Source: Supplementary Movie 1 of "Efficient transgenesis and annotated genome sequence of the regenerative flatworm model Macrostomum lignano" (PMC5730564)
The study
The authors try to deliver foreign material, including DNA constructs, into freshly laid, fertilized one-cell eggs of this small, transparent, regeneration-capable marine flatworm, with the aim of making transgenic animals. They also assemble and annotate its genome to help choose promoters.

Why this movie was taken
It documents the egg-handling and injection procedure. Eggs are about 100 µm across, with a relatively hard shell and a yolk-rich cell. They are separated with plastic pickers and lined up in seawater medium on an inverted microscope. A blunt glass holder (about 140 µm outer, 50 µm inner diameter; the wide pipette at left in the first frame) keeps an egg in place. A fine pulled glass needle (at right) injects; a piezo device helps it pass the shell and cell membrane. The view is transmitted light, single panel, with no fluorescent marker visible. The injected material, egg genotype, time scale and scale bar are not given for this movie; many frames are repeats.

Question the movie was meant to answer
How are the eggs handled and injected, and how do egg, holder and needle behave during it?

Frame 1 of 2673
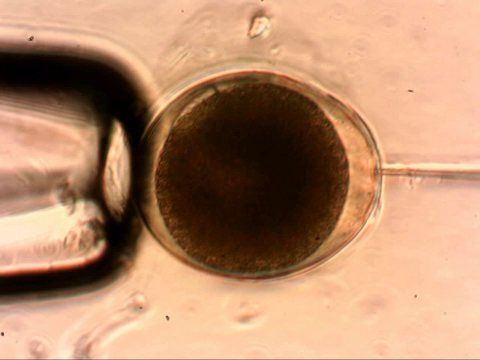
The system is a freshly laid Macrostomum lignano egg, a single fertilized cell sealed in its own shell. As is known for this worm, the oocyte packs its own yolk rather than relying on separate yolk cells, and the shell comes from granules the egg releases around laying, then hardens. Inside, the maternal and paternal genomes must come together before spiral cleavage divides the cytoplasm among embryonic lineages. DNA delivered before that first division has the best chance of reaching every descendant, germline included. The experiment therefore tests whether this cell can survive having its shell and membrane breached, and reseal afterward.

At present the egg appears intact and undivided. Its cell is one rounded mass with no cleavage furrow, so dense with light-scattering yolk and other granules that no nuclei can be seen. The clear shell stands away from the cell at the ends facing holder and needle, leaving a fluid-filled gap, so the needle must cross two separate barriers. The holder braces the shell on one side while the needle meets it on the other. The tip seems to end at the shell, and the cell surface shows no dent or leaking yolk, so penetration probably has not happened yet.

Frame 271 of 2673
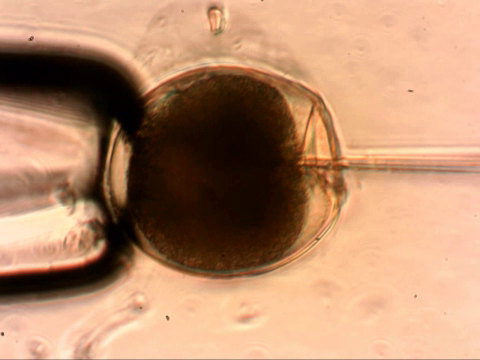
The egg is now taking the needle's load through both its barriers. The shell bends before it yields: early in the interval it folds inward as a creased funnel around the needle, while its far end is pressed into the holder's mouth. A freshly laid shell is probably tough but still flexible, so it spreads the force instead of shattering. Needle push and holder suction could both contribute to that seating.

The cell then deforms too. Its face toward the needle flattens and becomes slightly dented around the contact, as expected if the plasma membrane and its actin-rich cortex stretch before rupturing. The tip reaches the cell margin, but yolk would hide any deeper part, and the inner fold may be shell still tented ahead of the tip. Entry into the cytoplasm is therefore possible but unproven. No yolk stream escapes and no swelling shows delivery, so the cell has held its contents so far.

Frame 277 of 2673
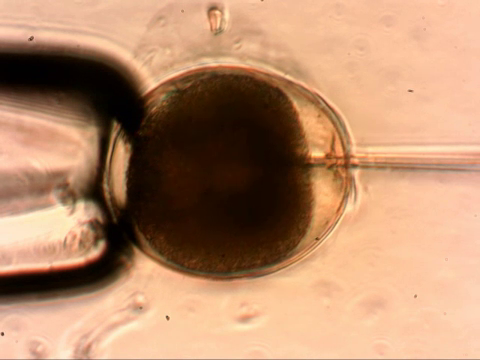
The shell has given way at the needle and sprung back, releasing most of the strain it was storing. Its deep inward funnel collapses within a few frames and the outline becomes a smooth curve again, while the needle still spans the fluid gap. That combination fits puncture with elastic recoil along the shaft better than simple needle withdrawal. Only a small creased collar remains inside the shell, probably its torn or inturned rim gripping the glass. This supports the earlier suspicion that the inner fold was tented shell.

The cell rebounds as well: its face moves back toward the needle as the compression is relieved. The shaft now disappears into the yolk with only a slight local dent, so the plasma membrane has probably been breached, though granules hide the tip. A faintly paler patch inside could be injected fluid parting the yolk, or merely yolk redistributing in the relaxed cell. No yolk leaks into the gap.

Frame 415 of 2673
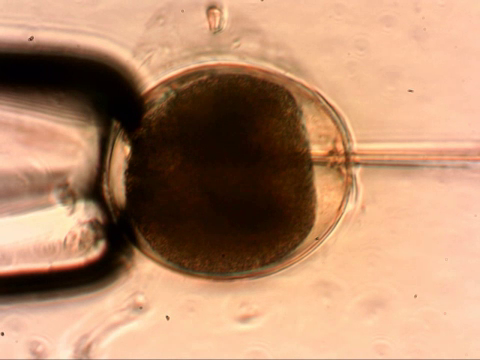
The needle first drives a little deeper, and the cell then recovers slowly around it. Early in the interval more shaft slides inward, yet it drags the shell and the cell's face back by only about 1–2% of the egg's length. That is what glass sliding through a hole it has already made would do. The face then regains part of that distance while the shell stays put, as expected for viscous relaxation of cortex and yolk.

Late in the interval, with the shaft still, shell and face step outward together and creep on by about 1%. The creased collar shrinks at the same time, so the inturned shell is probably slipping or relaxing along the glass. The visible yolk area grows by about 2% with this; a small injected volume could contribute, but the egg also shifts slightly, so delivery is not shown.

The earlier central pale patch does not grow into a pool. It gives way to diffuse, paler mottling toward the needle side, and a small grainy spot becomes visible deep in the yolk near the holder during the step. Yolk shifting, fluid mixing in or a small focus or tilt change could each explain these. No yolk leaks, so membrane and cortex probably fit closely around the shaft.

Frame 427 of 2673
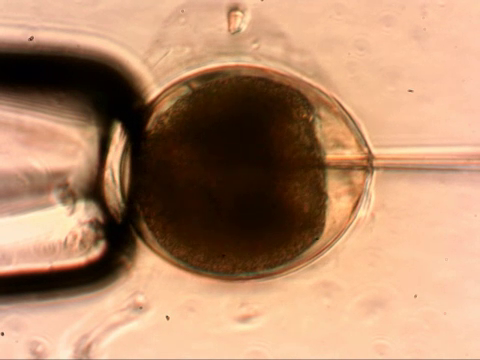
The egg is being pulled in the reverse direction: the needle is drawn back, and the shell clings to it instead of letting it slide free. The inturned collar disappears and the shell rises into an outward peak at the shaft, which supports the earlier view that the collar was shell gripping the glass. The grip is stronger than the holder's hold, because the whole egg moves by about 6–7% of its length and its far end backs most of the way out of the holder's mouth. The peak travels only slightly further, so the shell stretches little. Debris stuck to the egg's outer coating travels with it, while debris lying on the dish stays put.

The cell moves with the egg but its face lags a little behind the shell peak, so the fluid gap widens at the needle end. The face stays nearly straight, with slight unevenness near one shoulder as cortex and yolk readjust. The shaft still meets this face, and a dark streak continues its line inward, so the tip is probably still inside. Neither a yolk stream nor clear swelling appears, so resealing remains untested and delivery unproven.

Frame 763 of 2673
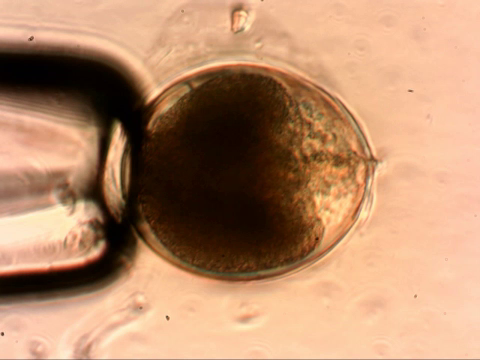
The egg cell first surges toward the puncture and then loses its smooth boundary there. As the needle starts to slide out through a shell that now stays still, the cell's face bulges after it and closes roughly 40% of the fluid gap within about 20 frames. The withdrawing glass may be drawing membrane along, compressed yolk may be relaxing, or injected fluid may be pushing from inside; nothing here separates these.

The face then loosens while the shaft keeps sliding out. The dense yolk retreats from the wound, and granular contents thin into pale, bubbly material that reaches the shell around a granular strand along the needle's track. The retreat slows once the needle has gone. Probably the membrane and cortex tore, letting cytoplasm escape; blebbing behind a stretched membrane is also possible. Elsewhere the dense yolk keeps a fairly sharp edge, so damage looks local. The earlier close seal around the shaft has not held.

The shell contains most of the spill. The egg's far end leaves the holder's mouth before the needle comes free. A thin strand follows the departing tip, then shrinks to a small tuft that may help plug the hole. The shell peak persists without the needle, so it has set or is tethered by the strand. Resealing is not evident, and survival and DNA delivery remain unknown.

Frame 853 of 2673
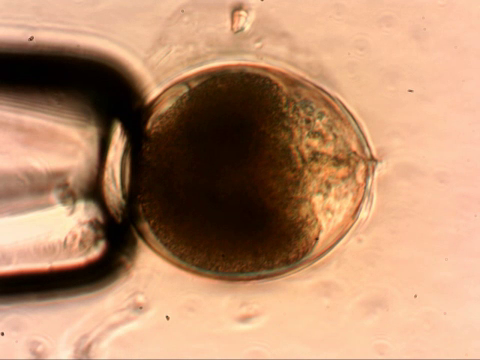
The injured egg has moved from spilling to slow settling. With the needle gone, the pale material beside the wound stops advancing and instead coarsens gradually: round, vesicle-like bodies become more distinct, and the granular strand along the needle's track becomes less continuous. The dense yolk mass also rounds slightly, as its broken face becomes less hollow near the track and one shoulder draws back a little from the shell. This fits the pressure driving the spill having largely dissipated, but passive yolk settling could look the same as weak cortical contraction.

In other large eggs, calcium entering a wound triggers vesicle fusion into a membrane patch, followed by actomyosin closure. The vesicles here could be part of such a repair, or simply spilled organelles swelling and merging in the surrounding fluid. No continuous new cell edge separates them from the yolk, so resealing is unproven. The shell keeps its peak and still holds the spill, with no obvious further leakage outside.

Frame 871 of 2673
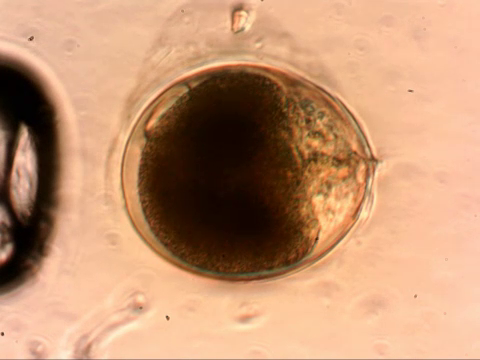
The egg is now released from its holder and carries its own load again. As the glass backs away, egg and attached coating are tugged briefly toward it, then spring back to their original place after contact breaks, while nearby substrate features stay still. The coating or shell is therefore probably an elastic anchor to the dish; in the animal's life, such stickiness would keep laid eggs in place.

The end that sat in the mouth is a smooth, unpunctured curve, so suction has left no visible lasting damage there. The opposite peak persists without any pull, which confirms that needle damage, by plastic set or the inner strand, holds it, not ongoing stretch.

Release also reveals a clear fluid crescent, largely hidden before by the holder's dark rim. The yolk mass beside it has a sharp edge and has shed no obvious granules, supporting local injury. The spilled material barely changes through the jolt, so resealing remains unproven.

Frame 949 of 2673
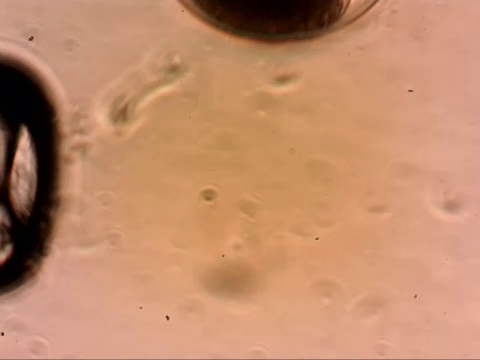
The injured egg has reached a mechanically quiet state: through the first part of this interval, the dense yolk, pale vesicle-like material and granular strand hardly change. With the needle and holder no longer loading it, the spill probably has little pressure left to drive it. A plugged puncture or a resealed cell could also hold it steady, and no new cell edge appears to tell these apart.

The egg then leaves the view because the dish is moved, not by any activity of its own. It travels in register with the debris on the dish, while the holder stays put. Keeping its place during this shift fits the earlier idea that its sticky coating or shell anchors it. While still visible, the shell peak and contained spill survive the ride, and no obvious yolk trail is left behind. No cleavage has been seen, so this egg's survival and DNA delivery remain unknown.

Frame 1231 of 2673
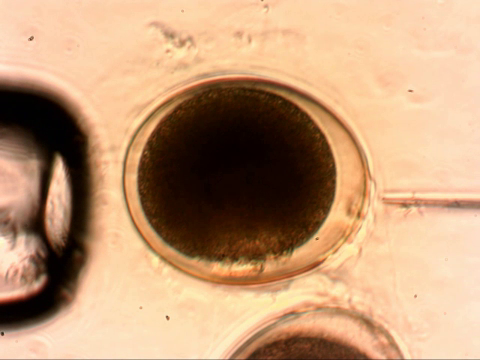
A different egg takes the injured one's place: a cell that has probably not been injected, brought in as the dish moves past empty floor. Its shell is a smooth oval with no needle peak, and its yolk mass is rounded and dense with no spill. No furrow is visible, so it appears to be still one cell, although the opaque yolk hides its nuclei. A neighbouring egg and the flocculent material around both travel in with it, which fits the sticky coating suggested earlier.

The cell sits off-centre in its shell, leaving the widest fluid gap toward the needle. One flank is paler and rougher than the rest, and a few small bodies lie in the gap. These features precede the needle's arrival, so this approach did not cause them; uneven yolk, extruded granules, polar bodies or handling damage are all possible. Holder and needle then close in, but neither visibly deforms the shell, so both barriers remain untested.

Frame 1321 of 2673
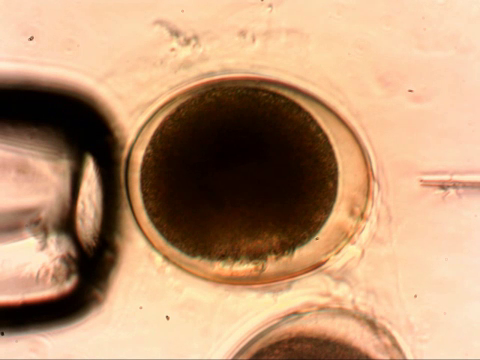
The second egg takes its first small load, from the holder alone, and yields as a whole instead of denting. As the holder comes up against it early in the interval, shell and cell shift together toward the needle side by about 2% of the egg's length, with the fluid gap nearly unchanged. The shell therefore carries this push without visibly squeezing the cell. The neighbouring egg and the flocculent material shift along with it, by somewhat less, while faint marks on the dish floor stay put. This supports a compliant, sticky coating that links the two eggs and lets them give a little without coming free. The needle has drawn back, so no puncture has been attempted.

After that the egg creeps back by part of this small shift although the holder barely moves, as a stretched coating would slowly recover. The paler flank neither spreads nor sheds yolk, which argues against an active leak and makes uneven yolk or older, stable damage more likely. The small bodies in the gap also persist. No furrow appears, but with the time scale unknown, this says little about how close the cell is to dividing.

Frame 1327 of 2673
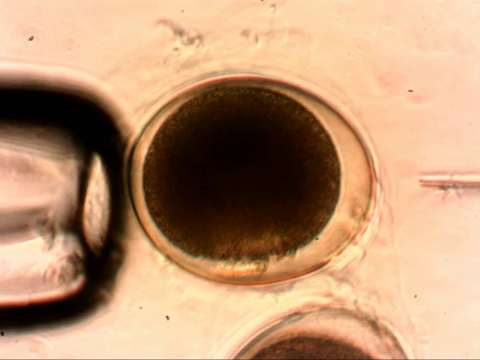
The second egg takes another gentle push from the holder and again yields mainly as a whole. Shell and cell shift together a little toward the needle side, while the fluid gap and the cell's rounded outline barely change, so little of this load seems to reach the plasma membrane. The holder advances about three times as far as the egg moves. The difference is probably taken up by the remaining space and soft outer coating between glass and shell, perhaps with slight flattening of the shell there, though the holder's dark rim obscures the contact.

Flocculent material beyond the shell is carried along, and the neighbouring egg shifts almost as far as the pushed one, while marks on the dish floor stay in place. The two eggs are therefore mechanically linked even under this light load, probably through the coating material between them. Seating by suction is not evident, and the needle remains clear of the shell. The paler flank and small bodies in the gap persist without shedding yolk, so both barriers remain unbreached by the needle.

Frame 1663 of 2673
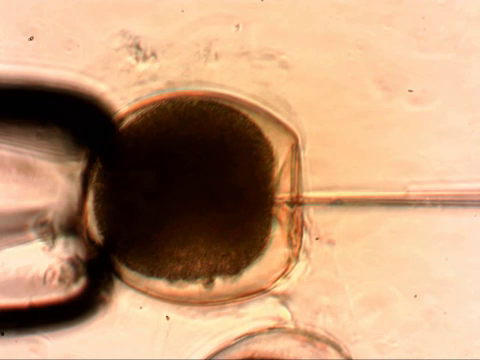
The second egg now takes needle load through both barriers, and its shell twice recovers elastically before it is bent much harder. Two lighter pushes slide shell and cell together toward the holder, the first by about 12% of the egg's length, with only a local dent. Each time the needle eases off, the shell becomes smooth again and, after the first, the egg returns about two-thirds of the way. No peak or leaking yolk appears, so these contacts probably did not puncture it.

A stronger push then seats the far end in the holder's mouth and folds the shell into a creased funnel around the needle. The cell's near face flattens as the funnel reaches it, as in the first egg before recoil, so this is probably tented shell, with cytoplasmic entry unproven.

The neighbouring egg is dragged about three-quarters as far as the pushed one in the first push, while marks on the dish floor stay put. The sticky coating therefore binds the eggs to each other more tightly than it holds them to the floor. A small yolk-coloured bump stands out on the paler flank, perhaps squeezed outward or simply rolled into view, but no yolk streams out.

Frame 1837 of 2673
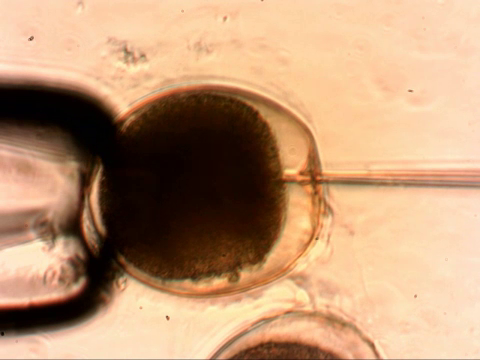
The second egg's shell has now probably been punctured and is springing back along the needle, as the first egg's did. The needle's sideways shift first turns the egg and pulls the neighbour along. A further push then drives the funnel deeper and presses the cell's face inward. The strain holds for a while, then relaxes in steps. In the first step the funnel shrinks while the shaft, apart from a slight sideways shift, stays where it is, so the shell has moved along the glass. In later steps the shaft backs out a little, which helps the funnel shrink to a small creased collar. The shell rounds out and the shaft spans the fluid gap to the cell. That first step favours piercing over simple needle retreat.

The cell also recovers its rounder shape, its face moving toward the needle while the gap at the holder end widens. Little dent remains around the shaft, so membrane entry is plausible, but yolk hides the tip. Neither leakage nor swelling shows delivery.

The bump on the paler flank travels with the turning egg without obviously growing, which favours rolling into view over continuing extrusion.

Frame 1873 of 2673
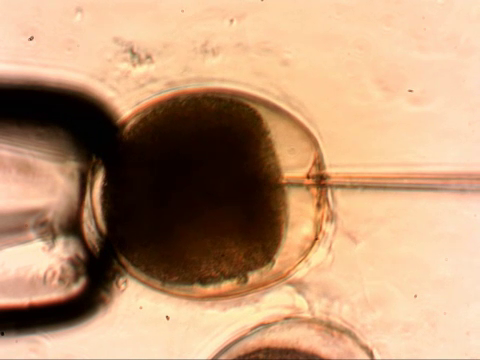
The second egg is being worked back and forth by the needle, and the shell's grip on the glass carries it both ways. A renewed push, with a sideways shift, folds the shell inward again. Drawing back then pulls it smooth and into an outward peak, and a final advance restores the small inward collar. During the pull, bare shaft crosses the whole fluid gap, which strongly supports shell puncture. The whole egg follows, its far end backing most of the way out of the holder's mouth, and part of that shift is undone by the final advance.

Within that common movement, the cell's face travels only about half as far as the shell's folded rim at the shaft. It is pushed into a slant, rounds out during the pull and partly slants again, as expected for an elastic cortex around viscous yolk. The shaft keeps meeting this face, so the tip is probably inside, though hidden. Unlike the first egg's later withdrawal, this partial pull releases no yolk. No swelling shows delivery.

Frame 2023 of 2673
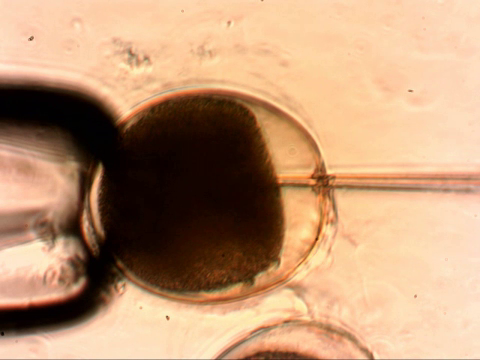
The second egg's shell and cell respond differently to another small inward load. After little initial change, the shell briefly folds further in at the needle, then recovers more gradually until only a tight knot remains around the shaft. The cell's near face is pressed toward the holder and returns only partway. It ends straighter and more slanted, with a wider fluid gap before it, a slightly narrower one by the holder, and its paler flank nearer the shell.

This fits a springy shell around a more viscous cell: yolk has probably been pushed sideways, and cortex and cytoplasm flow back slowly. The needle tip may also still be holding the face, since the shaft meets it throughout, with yolk hiding its depth. Slight egg rotation could add to the slant.

No yolk escapes along the shaft, and the paler flank stays coherent. The cell gains length in one direction while losing it in another, so this is better read as reshaping than as swelling from delivered fluid.

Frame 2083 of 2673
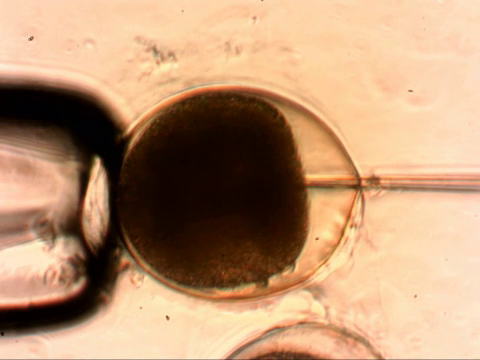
The second egg is being drawn back with the needle, and its far end slips right out of the holder's mouth, as the first egg's also did during withdrawal. Holder suction is therefore probably weaker than the shell's grip on the glass. That grip carries the pull: the shell's rim rises into an outward peak early, holds through a pause, then is drawn out a little further at the end. Its coating moves along and the neighbour is dragged less than half as far, while marks on the dish floor stay put, so the coupled coatings still give.

The cell travels almost as far as the shell, with only a modest widening of the needle-side gap, so most of this is whole-egg movement. Its slanted face becomes more upright as the earlier compression eases. The shaft still meets the face, so the tip probably remains inside. No yolk escapes and no swelling shows delivery.

The knot now sits on the shaft outside the peak, so it is probably adhering coating or everted rim, not simply an inturned shell collar as I suggested.

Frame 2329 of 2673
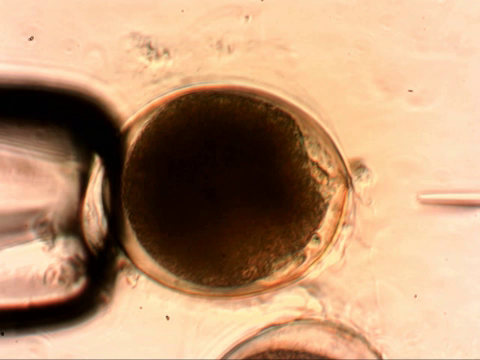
The second egg has now been through complete needle withdrawal, and its cell surface is visibly disturbed at the wound. First the flattened face rounds out as the shaft slides back, then within a few frames it is drawn into a granular cone along the shaft. The glass slides outward through the puncture at that moment while the shell barely moves, and the cell's face follows it. This probably means that membrane and cortex cling to the glass, strongly supporting earlier cell entry, though injection pressure could help push yolk outward. As the needle slides free, the cone shortens and the shell partly recoils, keeping a blunter peak.

Pale, vesicle-like material and a granular strand remain between the rough cell face and the puncture, suggesting a smaller spill than in the first egg, or blebbing. A tuft outside the shell may be leaked cytoplasm or displaced coating. The cell now reaches further into the needle-side gap, but its visible yolk area has grown by only about 1%, so reshaping explains this better than swelling from delivered fluid. Neither delivery nor resealing is proven.

The knot first stayed at the puncture as the glass slid past it, then travelled outward with the glass, so it was adhering material rather than everted shell rim.

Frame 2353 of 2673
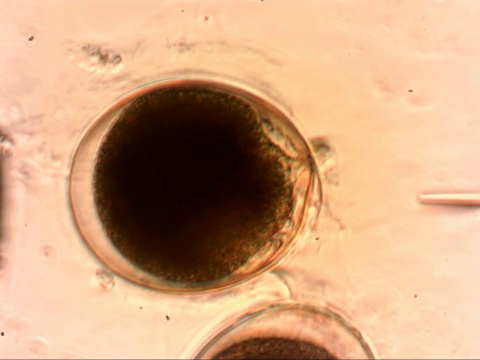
The second egg is being freed from its holder, whose grip carries the whole egg along before it lets go. As the glass backs away, shell and cell move together by nearly a fifth of the egg's length, dragging the flocculent coating and, less far, the neighbouring egg, while marks on the dish floor stay put. Once contact breaks the egg recovers only a minor part of this. The first egg returned fully, so this anchor has probably slipped or been remodelled by repeated handling, or has settled nearer a resting place from which the needle had pulled it. The tow also shows that suction or adhesion was stronger than my "weaker" suggested.

The released end is smooth and unpunctured, with a broad clear crescent beside a sharp yolk edge, so visible injury remains local. The cell's size barely changes, giving no further support for swelling.

Slight egg rotation shifts the wound, but its pale, vesicle-like material, outer tuft and blunt shell peak persist without an obvious new spill. The spill is therefore cohesive or under little pressure; resealing and delivery remain unproven.

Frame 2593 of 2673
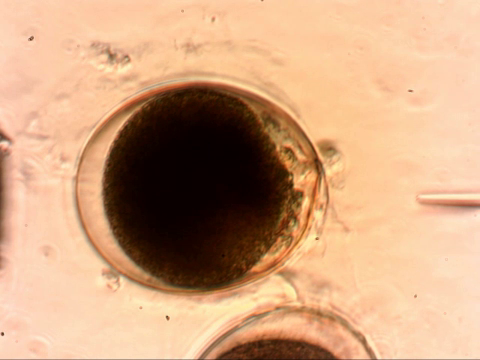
The second egg is nearly at rest: its coating recovers slightly and its wound settles. Shell and cell creep back toward the needle side by about 2% of the egg's length, quickly at first and then almost stopping, with flocculent material and, slightly, the neighbour moving along. Marks on the dish floor do not move, so this is real recovery and not dish drift. The decaying creep fits a viscoelastic anchor. Yet both eggs end well short of where they lay on the dish before handling, so the coating has also slipped or stretched permanently.

Within the shell, the cell hardly changes: the clear crescent at the holder end and the cell's diameter stay the same to within about one part in thirty. This gives no support for swelling from delivered fluid, for obvious loss of contents or for contraction.

Beside the wound, pale material coarsens into more distinct vesicle-like bodies and small dark yolk clumps, much as in the first egg. The spill stays contained and the outer tuft persists, but no continuous new cell edge appears. Resealing and delivery remain unproven, and no cleavage furrow is visible.

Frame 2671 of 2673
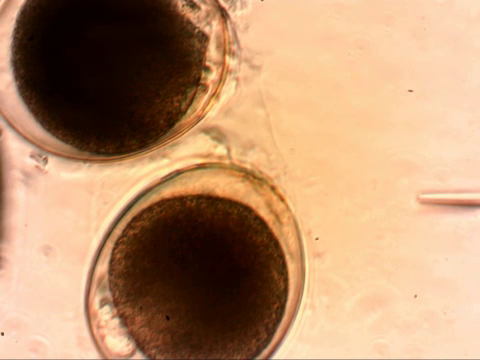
The second egg's wound is mechanically stable enough to survive transport: pale material and dark yolk clumps stay packed beside the cell, with no new stream as the dish is moved and then halts. The spill is therefore probably cohesive, but without a clear new cell edge this does not prove resealing.

The neighbour moves in near register, so the linking coating holds the pair together. The second egg starts slightly late, lagging the dish floor and the neighbour, and the pair ends a few per cent of an egg length out of its earlier alignment. This fits a compliant coating that still holds the handled egg, though more loosely than the neighbour.

The neighbour, not injected in this movie, is one smooth, dense, apparently undivided yolk mass. Pale, vesicle-like bodies lie in its gap too, perhaps extruded material or earlier damage, so such bodies alone do not indicate needle injury or repair. No furrow is visible in either egg; delivery, survival and development remain unknown.

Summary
A fertilized *Macrostomum* egg behaves as a springy shell around a softer, yolk-dense cell, with fluid between them. No frame interval is given, so times are frame numbers.

In the first egg, the shell folded inward around the needle by 271 and recoiled by 277 while the needle shaft stayed still, which points to puncture. A further small push followed, and the cell face changed little until 415. Needle pull-back peaked the shell outward and drew the whole egg partly out of the holder (427). The cell face then surged after the needle, closing about 40% of the gap, before the dense yolk retreated and pale granular material filled the wound side (by 763). This coarsened and stabilized, and the egg was released (871).

A second egg was in place by 1321. Two light pushes left its shell smooth, and a stronger one folded it (1663). It rebounded by 1837, and the cell face was left flattened (2023). Withdrawal by 2329 drew out a granular cone as the glass slid through the shell, suggesting that membrane and cortex clung to it, and left a smaller disturbance. After release (2353) the wound settled with no measurable change in cell size, and its material stayed put during transport (2671). No egg visibly cleaved.

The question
The movie answers the handling question clearly, but injection and its outcome only partly. The holder braces the egg (1, 1321), the needle indents and probably pierces the shell (271–277, 1663–1837), and the shaft spans the fluid gap to the cell (2023). The shell grips the glass more strongly than the holder grips the egg and follows the needle during pull-back (427, 1873, 2083). The holder then backs off (871, 2353) and the dish moves to bring the next egg (949–1231, 2671).

Withdrawal visibly disturbs the cell in both eggs (763, 2329). Yolk hides the tip, piezo pulses cannot be identified, and no tracer shows fluid entry. Delivery, resealing, survival and transgenesis are not shown; elsewhere, 1–8% of injected eggs are reported to give stable transgenic lines (PMC7053086).

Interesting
1. Pale material at the wound coarsened into vesicle-like bodies in both eggs (763–853, 2353–2593). It could be a repair patch or spilled organelles merging. Coarsening is fairly certain, repair is not, since similar bodies lie beside the neighbour, which was not injected in this movie (2671). Compare membrane dye and calcium imaging in normal and calcium-free medium, with uninjected controls.

2. Shells rebounded quickly, but the second cell's face stayed flattened (2023) until withdrawal. This suggests a viscous cell, although the face rounded out only as the shaft slid back, so the needle may have held it. Low to moderate confidence. Indent eggs with and without actin inhibitors, and cells freed from their shells if possible, and time their recovery.

3. The second egg dragged its neighbour through flocculent coating even under light pushes (1327, 1663), while marks on the dish floor stayed still. The first egg sprang back fully after release, but the second pair ended displaced (2593). This suggests an adhesive that binds eggs to each other and to the dish, elastic at small loads and slipping or stretching permanently after repeated large ones. Coupling and anchorage are fairly sure, the material is not. Pull paired eggs before and after enzyme treatment and measure recoil.

